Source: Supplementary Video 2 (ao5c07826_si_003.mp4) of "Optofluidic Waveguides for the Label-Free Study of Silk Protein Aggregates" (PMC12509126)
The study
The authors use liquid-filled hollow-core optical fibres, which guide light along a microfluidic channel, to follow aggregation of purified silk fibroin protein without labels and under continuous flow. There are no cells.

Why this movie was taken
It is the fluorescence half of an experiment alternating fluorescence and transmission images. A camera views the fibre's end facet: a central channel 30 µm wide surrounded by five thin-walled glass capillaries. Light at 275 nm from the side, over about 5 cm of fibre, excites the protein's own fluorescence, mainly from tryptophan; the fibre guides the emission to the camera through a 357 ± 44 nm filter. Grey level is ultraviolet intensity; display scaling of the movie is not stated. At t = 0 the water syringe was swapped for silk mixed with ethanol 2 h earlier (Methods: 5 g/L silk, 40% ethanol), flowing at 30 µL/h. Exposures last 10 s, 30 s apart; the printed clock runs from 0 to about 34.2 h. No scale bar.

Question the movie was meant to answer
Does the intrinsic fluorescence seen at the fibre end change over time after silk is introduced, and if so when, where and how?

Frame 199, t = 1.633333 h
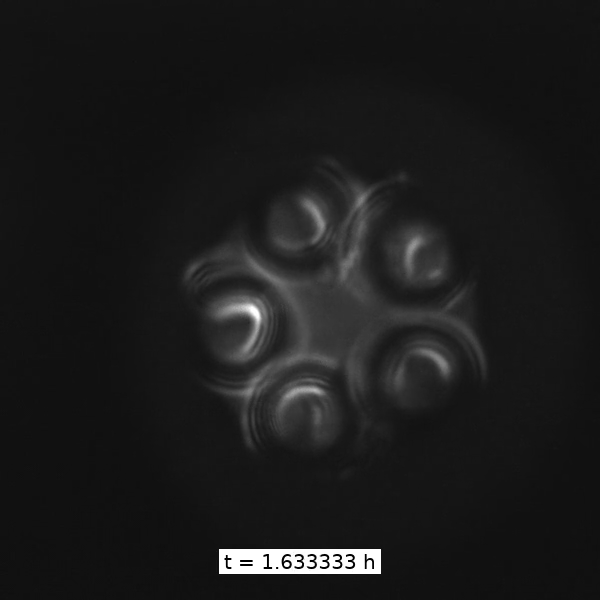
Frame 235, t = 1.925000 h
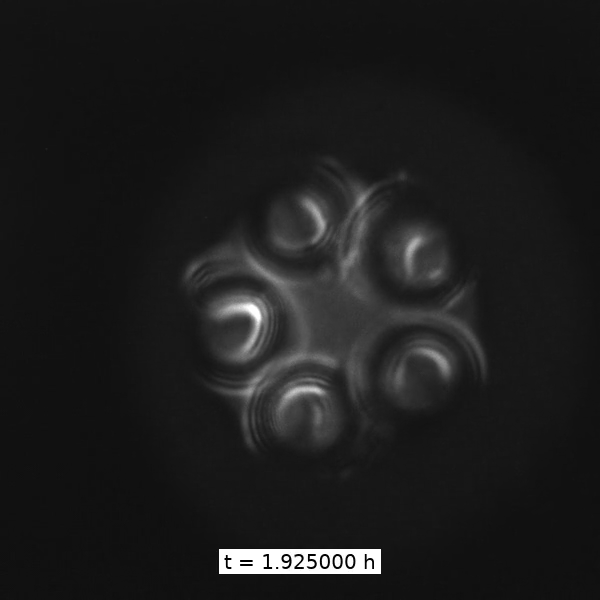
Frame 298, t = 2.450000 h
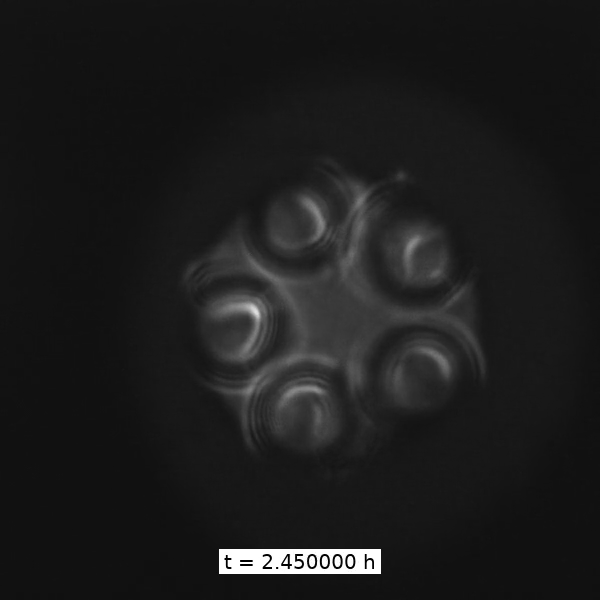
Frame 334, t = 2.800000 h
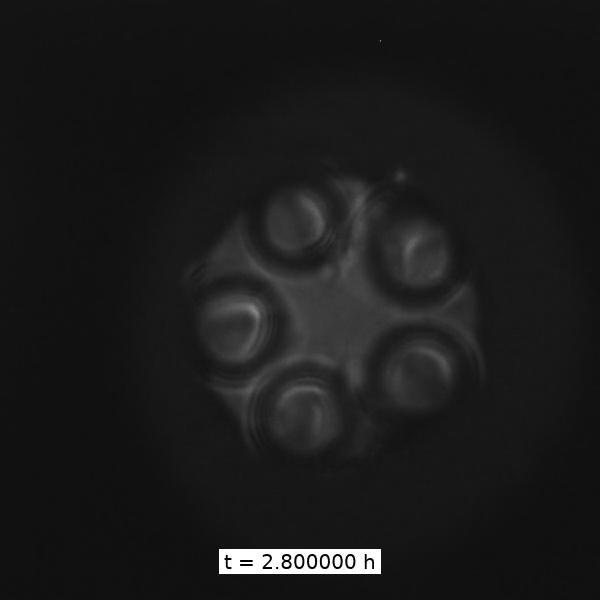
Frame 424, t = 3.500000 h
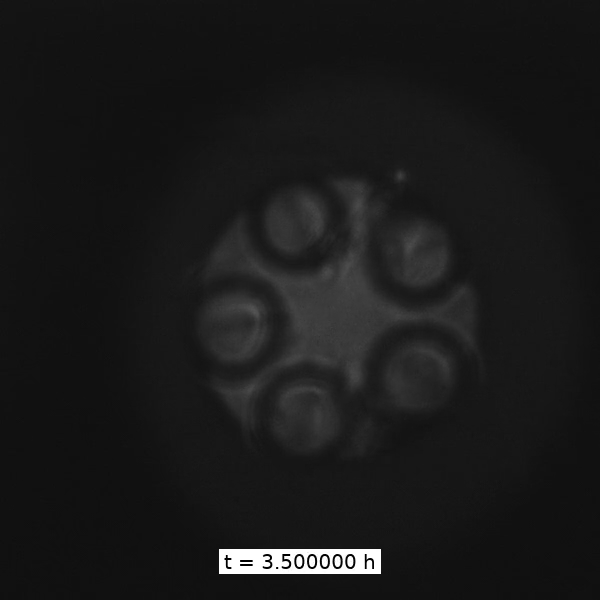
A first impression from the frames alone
Material lodges in a single capillary in one step and never leaves. Seen: at 3.91 h this capillary still has a smooth glow. By 4.90 h it is broken into bright and dark patches, and the notes place the change within one 3.5 min clock step at about 4.05 h, with about 40% loss of its emission and no change elsewhere. The mottling persists for 30 h of flow. Inference: this onset is too abrupt for growth from solution on the spot, so a preformed gel fragment, clump, bubble or debris probably arrived and was trapped near the facet. If it is fibroin, a narrow side channel is catching clumps made upstream, which would be a clogging mode separate from the gradual optical loss.

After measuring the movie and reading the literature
A clump suddenly covers one of five capillaries
About four hours after silk was fed into a liquid-filled optical fibre, something roughly 10–15 µm across suddenly covered much of one of the fibre's five side capillaries, at the end where the silk enters, and it stayed there for 30 hours, shifting abruptly once; it was most likely a silk clump caught at the mouth, but nothing here shows what it was made of or that it stopped the flow.

What could not be tested comes first: there is no solvent-only run, no second run, no chemistry and no flow record, and the transmission movie had gone dark before the event. The event is one occurrence, in one of five capillaries, in one run.

It is real. The upper-left capillary glows smoothly until 4.025 h; in the next available frame, 3.5 minutes later, its upper part is dark and the rest is broken into patches. Its brightness falls by a third, about fifty times its usual scatter, and its internal contrast more than doubles, while the other four capillaries and the channel only follow their slow decline. A fixed bright spot does not move. The darkened area is roughly 16 by 12 µm and mostly ends at the capillary's rim, though a small patch just outside also darkened.

The setup explains where such an object would come from. Fluid and light run in opposite directions, so the facet facing the camera is the inlet (Figs 1c and 5a). Its capillary mouths are the first narrow openings that material from the syringe, tubing or chamber meets. The silk had been in 40% ethanol for six hours and no filtration of that sample is described. A preformed clump caught at one mouth is the simplest reading; that it is silk is inference, and the cuvette curve is still early in its rise at that age.

A search of all six regions adds something the first reader missed. The same capillary rearranges abruptly once more, at 23.9 h, with no change in brightness. Loose material shifting would do this; a broken wall would not be expected to. A smaller change occurs in a neighbour at 16.7 h.

'Never leaves' fits the mottling, which lasts to the end, but the pattern is not static. The capillary also regains brightness relative to its neighbours, from 0.70 to 0.97. That is not evidence of clearing: its covered half stays flat until 16 h while the neighbours dim, and then falls with them. Shading does not prove that flow stopped.

The paper's thumbnails show the mottled capillary without comment, and its summed curve hides the step. It describes adsorption and a release at 29 h, not a capture.

Aggregate capture at one mouth of a parallel array is known with colloids. This is one uncontrolled instance, probably with protein: a useful warning to filter the sample and to plot capillaries separately, and a modest finding.

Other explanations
1. Non-silk debris (tubing, glue, glass) arriving the same way: ~17%. For: equally abrupt; no chemistry. Against: aggregating protein is the abundant particle source.
2. Trapped bubble: ~6%. For: ethanol-water, sudden. Against: irregular two-lobed texture lasting 30 h, no shrinking round outline; transmission cannot test it.
3. Particle on the quartz window or outer optics: ~6%. For: the small dark patch outside the rim. Against: most change ends at the rim and is finely structured.
4. Breakage or shift of the 380 nm capillary wall: ~4%. For: abrupt, lasting, one capillary. Against: dark rim keeps its shape; a second rearrangement 20 h later inside the lumen.
5. Growth in place: ~2% (no precursor: variation 0.26 and correlation 0.58 flat up to the step). Shift of rim deposit already there: ~4%, not excluded.
6. Imaging or encoding artefact: <1% (local, persistent, neighbours and dust spot fixed).

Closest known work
Nearest, passages read: PMC6102238, colloids in ten parallel slits, where clogging is 'mainly initiated by the capture of particle aggregates' at a pore entrance, visible in images. Same: an aggregate caught at one mouth of a parallel array. Differs: polystyrene, sub-micron slits, constant pressure, then cake growth. What is left as new: only the setting (aggregating silk, antiresonant-fibre capillary, seen by native ultraviolet glow), in one uncontrolled event.
PMC9803713, passages read: parallel tapered channels, sieving and bridging; cites stochastic clog starts by a large particle. Rigid beads, no protein.
PMC12509126 (source, read in full): adsorption and claimed release in this fibre; no capture.
Not opened, abstract only: PMC10386119 (single sub-visible protein particles in microfluidics); PMC5133813 and PMC7988050 (silk solidification or gelation by stress and shear); PMC5855990 (UV spectroscopy in water-filled antiresonant fibre).

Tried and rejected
Focus or drift jump (spot fixed to 0.02 px). Lamp or scaling event (neighbours, core unchanged). Gradual growth (no precursor). Transmission counterpart (blind by then). Step in the facet total (-3.4%, only the third-largest single-sample drop between 3.2 and 28 h). My own first claim that the object 'clears' over a day: withdrawn, since absolute brightness of the covered half stays flat and the neighbours dim. My earlier dark-pixel fraction (0.37 -> 0.20) used capillary R, which itself dims relative to the others; redone against all others it is 0.44 -> 0.27-0.29. A hot-pixel cause for the 23.9 h event: rejected, pattern change persists and maxima are unchanged. Ratios after ~31 h are too near the display floor. Frames between 484 and 491 were not available.

